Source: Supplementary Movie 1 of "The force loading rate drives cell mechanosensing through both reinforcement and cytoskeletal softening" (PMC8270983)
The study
The authors ask which mechanical variable cells sense. They apply forces to cells by stretching the substrate, with optical tweezers and with atomic force microscopy, compare the responses with a computational model of the links between actin and the substrate, and also ventilate rat lungs at different rates.

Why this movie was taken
It is part of the baseline description of cells before any external force is applied. A mouse embryonic fibroblast transfected with LifeAct-GFP, which labels filamentous actin (shown in grey), sits on a very soft (0.6 kPa) polyacrylamide gel coated with fibronectin. No stretch or drug is applied. Single panel, spinning-disc confocal, 60x water-immersion objective. The printed clock runs from 0 to 236 s over 60 frames, so about 4 s per frame (the methods state imaging every 2 s for 4 min). Scale bar 10 µm. A companion movie shows a cell on fibronectin-coated glass.

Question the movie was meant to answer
On a very soft substrate, how do actin features at the cell periphery behave over time, and if they move, in which direction and how fast?

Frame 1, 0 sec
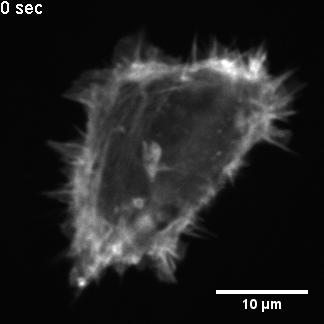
This fibroblast grips its fibronectin-coated gel through a molecular clutch: integrins bind fibronectin outside, and adaptors such as talin link them to actin inside. Actin polymerises against the membrane at the cell edge while myosin II pulls the network inward, so filaments tend to flow rearward. Engaged clutches resist that flow and pass force to the substrate. In other work, a 0.6 kPa gel yields so readily that force on each clutch builds slowly, adhesions stay small and actin often flows fast. The movie tests this baseline, with no external force, by asking whether peripheral actin moves inward and at what speed.

At the start the cell is only modestly spread, about 25 µm across, and LifeAct reports most filamentous actin in a band around the periphery, densest along the upper margin. Thin spikes, probably filopodia though some could be retraction fibres, project several micrometres beyond it, with faint lamellipodium-like veils between some of them. Only a few fine bundles run along the left flank and under the upper edge; thick stress fibres spanning the cell are missing, as expected if little tension is supported. The patches and small ring inside may be ruffles or actin around vesicles. A single frame cannot reveal flow, but the spikes and bright edge clumps provide features to track.

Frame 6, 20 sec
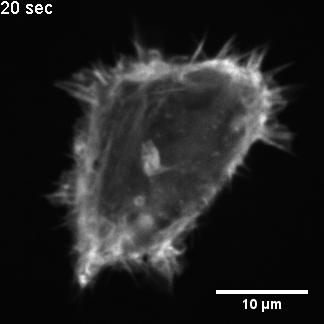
The fibroblast is folding its thin protrusions back into the cortex faster than it extends them at several sites, as expected if actin is being drawn inward and few adhesions hold it. At the upper right corner, the clump of filaments merges into a smoother band about 1 µm further in, a rough 50 nm/s, though it changes shape too much to be a clean flow measurement. The neighbouring veil also draws in, leaving a denser edge. On the left flank a long spike collapses into a bright knot at the cell margin, and the lower veil crumples into a curled tuft.

Several upper spikes steadily swing sideways about their bases. This favours filopodia with free tips over retraction fibres, which are normally anchored to the substrate. The main cell outline and inner bundles barely move, so the remodelling is mostly peripheral. Myosin pull and filament disassembly could both contribute; LifeAct cannot separate them.

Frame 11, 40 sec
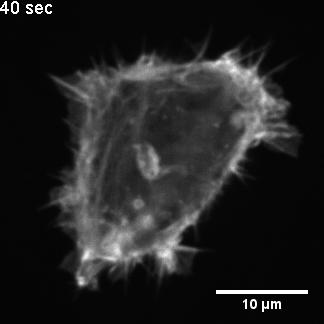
The fibroblast now swings back toward protrusion at several places, so its edge is cycling between extension and collapse rather than simply retracting. Thin actin veils, probably Arp2/3-driven lamellipodia, spread between spikes on the right and at both lower corners. The right-hand veil gains about 1 µm in 20 s, roughly 50 nm/s net. Beside the lower right corner, the curled tuft gives way to a straight spike, while a fan-shaped veil spreads beneath it.

Collapse continues along the upper margin, where the tall left spike disappears and a tuft brightens near its base. The peripheral band barely shifts, suggesting that assembly and inward pull roughly balance there; these edge changes do not by themselves measure retrograde flow.

Inside, the compact actin patch opens into an oval, bright-rimmed loop with a tail. This suggests a closing ruffle or an actin-coated vacuole, but without a membrane marker neither is certain.

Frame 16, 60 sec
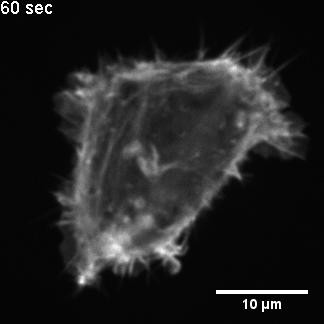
The fibroblast keeps cycling its edge out of phase, with some sectors collapsing as others spread, which suggests local control of assembly and pull. Near the lower right corner, the spike and veil that had just extended fail within 20 s: the spike swings up and bends, and the veil shrinks to a curled loop. Bending suggests poor anchorage, perhaps through weak clutches, or that these protrusions lift off the gel. The dense actin clump at their base shifts inward by about 0.6 µm (roughly 30 nm/s), consistent with rearward flow, though its shape changes. The upper tuft also flattens into the cortical band.

Elsewhere, veils spread at the upper left as a long spike there shortens into bright clumps, and on the right where spikes become webbed together. Inner bundles hardly move.

The internal loop opens on its left side and a blob grows at its free end, which weakens the closing-ruffle or intact-vacuole readings and favours a folded dorsal ruffle coming apart.

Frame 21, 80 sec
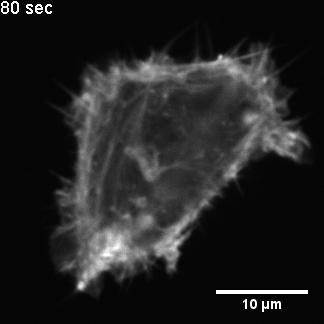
The fibroblast's thin sheets collapse where they had just spread, consistent with contraction and filament disassembly outrunning assembly, while a neighbouring sector takes over protrusion. At the upper left, the veil's margin draws back by about 2 µm (roughly 100 nm/s), leaving bare spikes and a denser cortex. The bright tuft in that sector shifts inward by somewhat under 1 µm, around 40 nm/s. The sheet margin therefore overstates actin flow, because disassembly or folding can add to its retreat. On the right, the webbed fan curls into a bright tuft, most of it after 72 s, suggesting weak anchorage to the gel.

Along the left flank near the lower corner, a thin veil advances about 1 µm, its upper border marked by a spike that bends into an arc. Beneath the lower right edge, the curled loop closes briefly, then shrinks to a stub.

Inner bundles stay in place. The internal ruffle-like actin compacts into a V, so it is reorganising rather than dispersing, while another patch drifts about 1 µm toward the right edge, so not all actin moves inward.

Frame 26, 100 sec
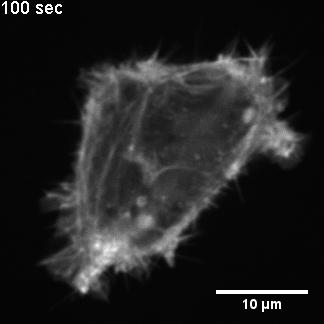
The fibroblast shifts protrusion down its left side, while the upper-left sector retracts again. Spikes on the lower left flank lengthen by about 1 µm, mostly by 92 s, then nearly stall. At the lower-left corner, the arc-edged veil is replaced by a fan of straight spikes reaching about 1 µm further out, as expected if bundled filaments now push the membrane while sheet-like actin collapses between them.

Along the upper-left flank, several spikes disappear and the bright tuft merges into the cortex. The tuft travels about 0.9 µm (roughly 45 nm/s), but mostly along the flank toward the cell's base and hardly deeper into the cell, so this is sliding within the cortex rather than clear rearward flow. The right-hand tuft compacts as a faint veil spreads beneath it.

Inside, the V-shaped actin loses its right arm and a fine bundle leading to it becomes clearer. The small ring nearby, blurred at 80 s, is again a clear circle about 1 µm wide as at the start, possibly actin around a vesicle. The patch near the right edge has stopped drifting outward.

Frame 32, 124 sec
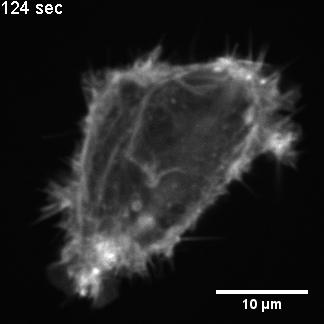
The fibroblast keeps relocating its protrusions around the lower-left corner. The fan of spikes on the flank side holds until about 116 s while a faint veil spreads round it, then folds into the cortex, retreating about 2 µm, mostly within 8 s. At over 200 nm/s this far outruns the 30–40 nm/s of earlier inward-moving tufts, so buckling, detachment or disassembly probably dominates over steady rearward flow. On the other side of the corner, a small veil narrows into a spike about 1 µm further out, and a new veil spreads beside it, so the corner still gains ground.

Just above, flank spikes reorganise into a fan converging on a bright node, perhaps bundled by crosslinkers or a small adhesion. Near the lower right corner, a spike slanting up about 2.5 µm at 104 s points straight out by 108 s and reaches over 4 µm; so fast a change suggests it swung into focus rather than grew. The upper-left cortex smooths again, and the right-hand tuft compacts.

Inside, the V's left arm joins the fine bundle into one thin, kinked line and its right-hand arc shortens. The small ring stays hollow and drifts about 0.6 µm; keeping its shape favours a vesicle-like structure over a ruffle.

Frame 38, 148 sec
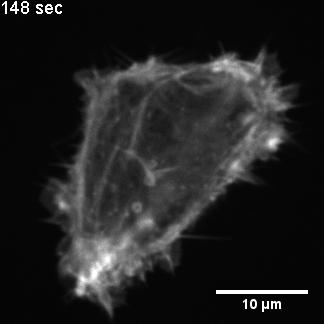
The fibroblast compacts its right-hand tuft and draws it inward, the clearest inward movement of dense peripheral actin so far. The tuft's bright core moves about 0.9 µm toward the cell body in 24 s, roughly 40 nm/s, matching earlier estimates while the cortex behind it barely shifts. It slows after about 140 s, so the pull on this weakly held actin is uneven, and compaction could shift the apparent centre.

At the lower-left corner the cell does the opposite: neighbouring clumps coalesce into a dense strip whose centre shifts about 1 µm outward, while a veil beyond it narrows into a pointed, spike-like fold about 1 µm longer. Actin therefore gathers here, probably by local assembly, rather than flowing in. On the left flank the fan of spikes folds back by about 136 s and a rounded veil replaces it, yet its bright node hardly moves, so that node may be anchored. Faint veils spread at both upper corners, the right one late. The straight spike near the lower right lasts and lengthens by about 0.5 µm, so it is a stable filopodium, however it first came into view.

Inside, the right-hand arc shortens and straightens as the V's tip curls into a small loop; the hollow ring stays put.

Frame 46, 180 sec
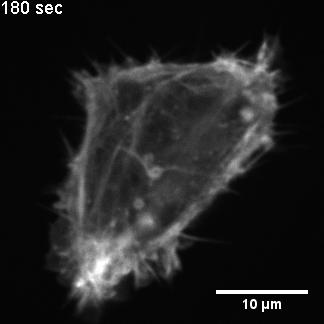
The fibroblast again draws dense peripheral actin inward while its thin protrusions fold, consistent with rearward pull on weakly held filaments. The right-hand tuft moves about 0.8 µm further in and fades, mostly after 160 s at roughly 35 nm/s, close to earlier estimates. Just below it, a spike lengthens until about 164 s, then swings up about its base and lies against the tuft, enclosing a narrow gap. Such swinging implies a poorly anchored shaft. A thin veil at the upper right corner spreads by 160 s and collapses, and the spikes below it shorten into a smoother, denser margin.

On the left flank the bright node merges into the cortex by 176 s, weakening my suggestion that it was anchored, as a faint veil spreads lower down.

Inside, the curled V tip becomes a small hollow ring, and its right arm, which had been shortening, now extends as a thin line toward the right cortex. Near that cortex a patch rounds up in place. These could be actin-coated vesicles, but LifeAct cannot show membrane.

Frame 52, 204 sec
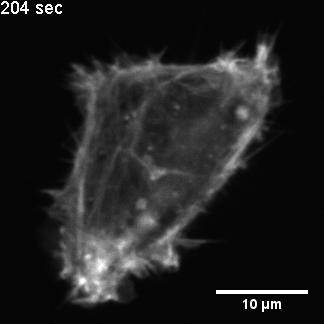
The fibroblast pulls in its right margin and folds its lower protrusions, so inward remodelling outweighs outward spread on these sides. The right-hand tuft merges into a smoother cortex about 1 µm further in, roughly 40 nm/s and close to earlier estimates, though merging blurs the measurement. The rounded patch beside it follows by only about 0.4 µm. Just below, the spike that lay against the tuft is left behind: as the tuft withdraws from about 196 s, a thin straight spike stands free beyond the margin, with a gap still open between it and the dense cortical bundle. The spike and tuft were therefore probably only in passing contact, and this shaft is not being absorbed into the cortex.

The lower-right fan curls into a compact clump, its tip retreating about 1 µm. The faint left-flank veil condenses by 188 s into a dense, ruffled rim that then largely holds. Opposing this, spikes just above sharpen, and a faint rounded veil, or possibly a bleb, appears late at the base.

Inside, the small ring becomes a triangular node after 192 s as its left arm straightens. Tension along the converging filaments could do this, and it weakens my vesicle suggestion for that ring.

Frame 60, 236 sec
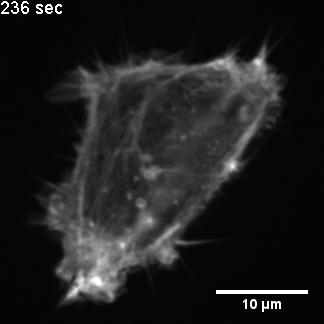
The fibroblast still draws some dense peripheral actin inward while thin protrusions turn over, but its densest actin now lies further out. The tall tuft at the upper right sinks about 1.3 µm, roughly 60 nm/s until 220 s and then about 20 nm/s, leaving finer spikes above its compact core; the early part may include compaction. On the right flank, the broad base of the free spike moves about 1 µm into the cortex by 220 s. It meets a bright cortical node that stays in place and then brightens by about a third, so this node grows where it is, perhaps at an adhesion, rather than being carried in.

At the lower-left corner, dense actin shifts about 1 µm toward the outer rim, against the inward trend. Protrusion also persists elsewhere: upper-left spikes lengthen by over 2 µm and gain a faint veil, while the lower-left flank fills into a broader ruffled sheet by about 216 s. The faint basal veil disappears by then; bleb or lamella remains unresolved.

Inside, the patch near the right cortex fades, weakening my vesicle suggestion, whereas the hollow ring persists. Thick stress fibres never appear, consistent with low tension on this gel.

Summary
The fibroblast polymerises actin at its edge and probably pulls some of it inward with myosin II, while integrin clutches give only limited hold on the soft gel. LifeAct shows the actin alone, so myosin and clutches are inferred. From 0 to 60 s the cell's edge sectors cycle out of phase, with veils spreading between spikes as neighbouring ones collapse. Between 60 and 124 s the upper-left veil withdraws, protrusion passes to the lower-left flank, and a fan of spikes there folds within about 8 s. The right-hand protrusion compacts from 80 s, moves inward through 148 and 180 s, and joins the cortex by 204 s, leaving a straighter flank at 236 s. The lower-left corner does the opposite: between 60 and 190 s its share of the cell's LifeAct signal doubles from about 9 to 18% and its area grows from about 32 to 53 µm². Total spread area ends within a few per cent of its start, so the cell relocates actin and edge toward this corner rather than shrinking. The inner bundles persist with modest rearrangement and no thick stress fibres form, consistent with low tension; the companion cell on glass has them throughout.

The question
The movie answers this partly. Peripheral actin is highly dynamic and biased inward, as expected for retrograde flow. The clearest dense features move at about 40 nm/s on average, best supported by the right-hand tuft (124–180 s) and the upper-right tuft (204–236 s), and both move unevenly. Actin flow near 28 nm/s has been reported for myoblasts on soft gels [PMC12120709]. These tufts are among the fastest features, however: of all bright spots that could be followed within 2 µm inside the edge, about 70% moved inward, with a median near 5 nm/s and the fastest tenth at about 30 nm/s. The bias fades to nearly zero deeper than 4 µm. Veils and spike fans retract at about 50 to over 200 nm/s, but folding, detachment and disassembly contribute, so those rates are not flow. Not everything moves inward: spikes swing sideways, one upper-left tuft slides along the flank, and dense actin at the lower-left corner lies about 1 µm further out at 236 s than at 180 s. The glass cell, measured the same way, gave a median near 8 nm/s, but one cell each at different magnification cannot show an effect of stiffness on speed.

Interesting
1. Spikes swing about their bases. One lies against the right-hand tuft by 180 s, and when the tuft withdraws from about 196 s a thin spike stands free instead of joining the cortex. Neighbouring protrusions may therefore touch without fusing. I am confident of the swinging, moderately that this is the same spike. Sparse photoactivatable actin with z-stacks would test it.

2. A bright site on the right flank stays within about 1 µm of the same place almost throughout, dims and brightens repeatedly, and is brightest at 236 s after a spike base moves into it. This could be a lasting adhesion. Confidence is low to moderate; paxillin imaging with traction microscopy would test it.

3. The internal patch becomes a V, then a node joined to thin filaments, while a small hollow ring nearby, present from the start, persists. The node may be a collapsing dorsal ruffle under tension and the ring an actin-coated vesicle. Confidence is low; a membrane dye, z-stacks and laser cutting of the filaments would help.

